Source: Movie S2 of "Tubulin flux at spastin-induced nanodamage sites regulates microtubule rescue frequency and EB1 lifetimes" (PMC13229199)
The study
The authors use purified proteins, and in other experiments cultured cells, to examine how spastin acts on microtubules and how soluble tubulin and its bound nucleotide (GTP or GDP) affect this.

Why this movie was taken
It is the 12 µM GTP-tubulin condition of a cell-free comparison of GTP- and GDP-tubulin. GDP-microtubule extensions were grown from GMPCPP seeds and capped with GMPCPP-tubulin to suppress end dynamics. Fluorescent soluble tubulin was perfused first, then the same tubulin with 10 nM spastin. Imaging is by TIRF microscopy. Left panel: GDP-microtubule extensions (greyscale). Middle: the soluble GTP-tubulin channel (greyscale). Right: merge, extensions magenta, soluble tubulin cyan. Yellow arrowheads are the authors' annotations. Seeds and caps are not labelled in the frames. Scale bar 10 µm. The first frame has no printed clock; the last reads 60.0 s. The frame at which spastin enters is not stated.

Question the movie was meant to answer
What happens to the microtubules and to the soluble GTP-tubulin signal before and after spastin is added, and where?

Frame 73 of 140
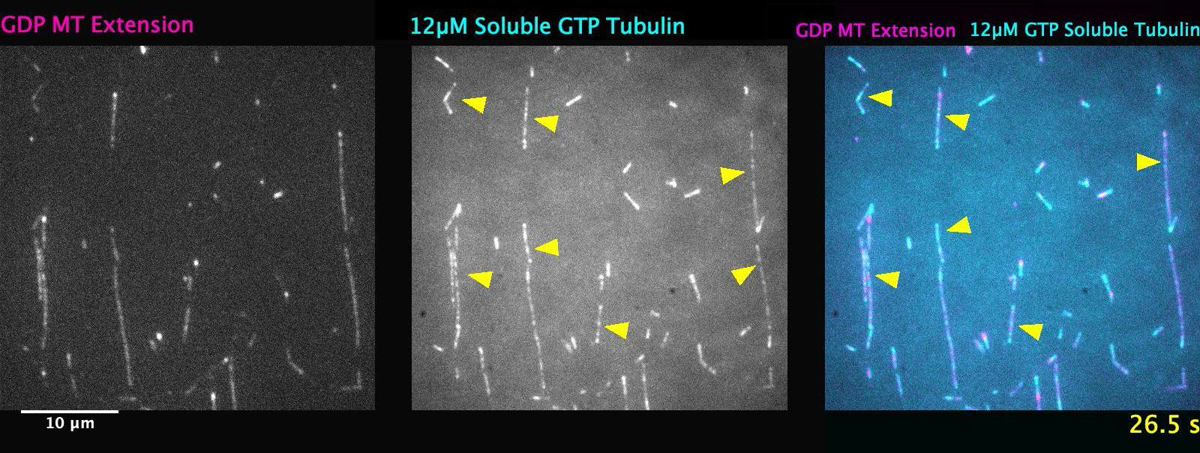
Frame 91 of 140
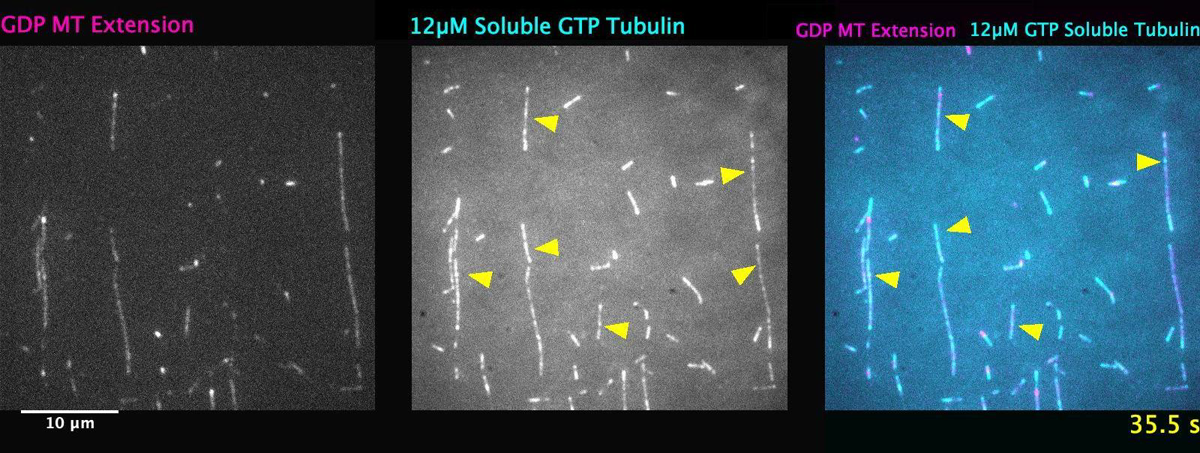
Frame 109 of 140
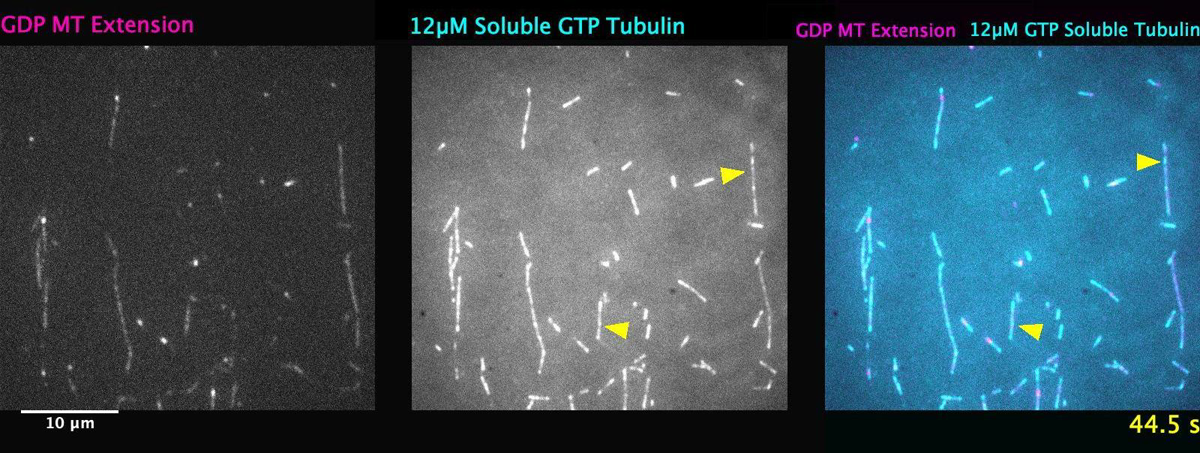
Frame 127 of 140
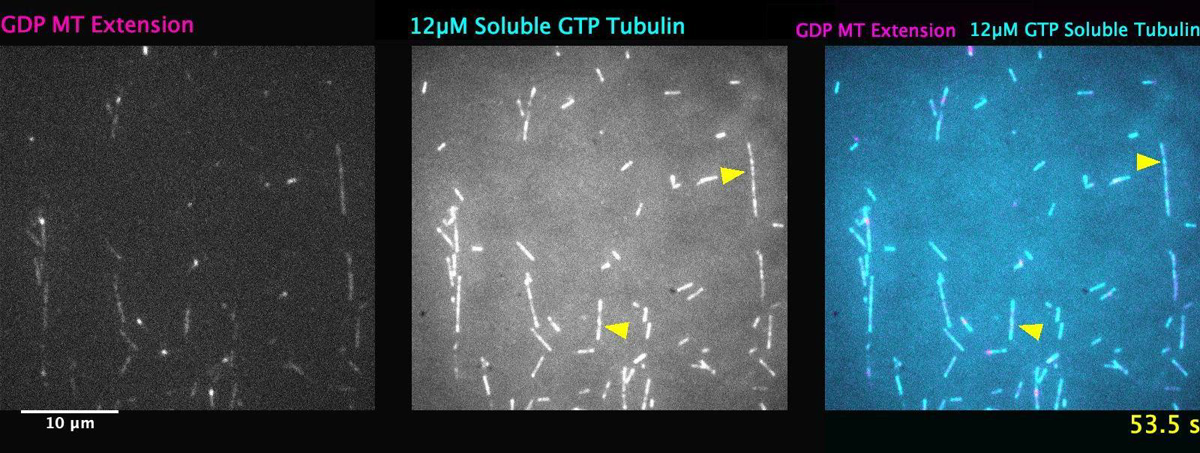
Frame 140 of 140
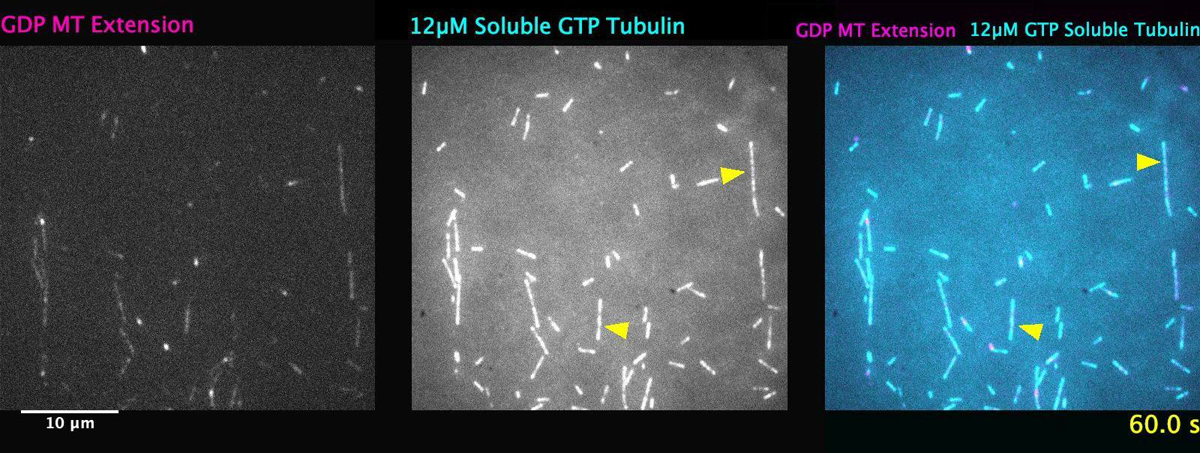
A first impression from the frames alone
Partly cut sites act as long-lived hinges, turning one microtubule into a jointed chain. The upper joint kinks from the mid-20s of seconds and the tail bend is clear by about 40 s. The tail bend sharpens at nearly the same place over many seconds, while the segments between joints stay straight and keep most of their length. By 53.5–60 s the shaft is a zigzag of tilted rods, several still meeting end to end. This suggests a measurable intermediate between intact and severed, in which some protofilaments or a thin tubulin-rich bridge hold two stiff pieces together. Spastin severing is usually scored as a single break time, so hinge lifetime and angle could report how much wall remains. Pieces that are already separate but anchored to the surface could look similar.

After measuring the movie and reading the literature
One damaged microtubule bent before it broke
At one of three joints measured on a spastin-damaged microtubule, the filament bent at one spot for about eight seconds before its two halves visibly parted; whether intact wall held it together was not tested.

What could not be tested comes first. These movies cannot count remaining protofilaments or resolve gaps below about 0.25 µm. I did not measure continuity at kinks in other movies, test the end coupling for significance, or compare bent-state lifetimes between tubulin conditions.

Spastin pulls tubulin out of the microtubule wall, and soluble tubulin refills some gaps. The first reader proposed that partly cut sites act as long-lived hinges. Of three joints measured on this microtubule, one fits that description.

At the tail, a weak bend (about 10° at 40-41.5 s) becomes 26° at 42.0 s and 38-55° by 47.5-49.5 s, at nearly one place. For 16 frames the soluble-tubulin line has no visible gap and the two fitted rods meet within 0.23 µm. At 50.0 s the offset jumps to about 0.4 µm, later 0.6 µm, and joint intensity mostly drops. Fitted ends move together before (r=0.61) and not after (r=-0.51, six frames). Against this, the offset already drifts before parting, two frames are defocused, and an abrupt kink onset would also fit a cut. I put a connected, weakened site at about 60%.

The upper joint does not meet the criterion: from 23.5 s its ends are mostly 0.2-0.4 µm out of line with weak signal. But the signal was weak there even while the shaft was straight, so a gap is not proven. The middle joint is unresolved; its rod swings away at 53 s and touches again by 56 s. Contact is thus poor evidence of connection. Methylcellulose in the severing buffer would, by established knowledge, keep loose rods near the surface. By 53.5-60 s, judged by eye, much of the zigzag is separate pieces.

By eye and unblinded, kinks followed by separation occur in 3 of 4 movies opened, S1, S3 and S4, including both GDP-tubulin movies. So a kink does not need GTP-tubulin; whether those kinks were connected is unmeasured.

The paper passages read do not describe bending; Fig. 1 and Fig. S1 show tilted pieces but plot intensities. The nearest paper opened reports that laser-damaged microtubules bending over 10° typically break, and some straighten (PMC7280784). Kinesin-buckled microtubules instead failed without a kinked intermediate (PMC13159159). Key earlier severing papers were unavailable.

Conclusion: a modest new case of a known kind, resting on one measured event. Next: blind bend-to-separation times across conditions, requiring end-to-end continuity.

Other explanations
1. Tail already severed at kink onset, ends held by crowding or surface contact. For: the middle rod returns to contact; methylcellulose; one-frame onset. Against: 16 frames without visible gap, then an abrupt offset. About 30%.
2. Bending from mismatch between inserted GTP-tubulin and GDP lattice. For: the paper describes such discontinuity. Against: localised bend; kinks by eye in two GDP-tubulin movies. About 5% as sole cause.
3. Bridge made of newly inserted tubulin rather than old wall. Both signals are present at the kink; not separable. GDP-tubulin kinks argue only that refilling is not required for a kink. This is a version of the connected reading, not an alternative to it.
4. Overlapping drifting seed or second filament. None seen on the tail kink by eye. Under 5%.
5. Drift, defocus or display artefact. Two blurred frames only. Under 3%.

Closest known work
Nearest opened: PMC7280784. Laser-damaged microtubules bend at the damage site; those bent over 10° typically broke, 18% straightened with tubulin alone. Same: local bend at damage, then break. Left as new: only that one such bend-then-part event (1 of 3 joints) is measured under spastin, with its duration.
PMC13159159 (opened): kinesin buckling breaks microtubules suddenly with no locally kinked intermediate; opposite behaviour.
PMC3521757 and PMC13345139: opened by keyword, no match for bend, bent, kink, flexib, hinge.
PMC6618852, PMC4890891: search results only, not opened. PMC6510489 (recalled as the earlier nanodamage paper): not available. Earlier mention of bending before severing cannot be excluded.

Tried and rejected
First tail fit hit its window edge and was discarded; wider refit used, which stopped at frame 126. Middle-joint fits often hit window limits: qualitative only. Old-lattice intensity at the joint was not used for wall thickness: rod average includes rows beyond the tip, and the SI warns that HiLyte647 signal is non-uniform and cannot detect nanodamage. Not run: significance test of end coupling, continuity fits in S1/S3/S4, blind lifetime comparison between GTP and GDP.

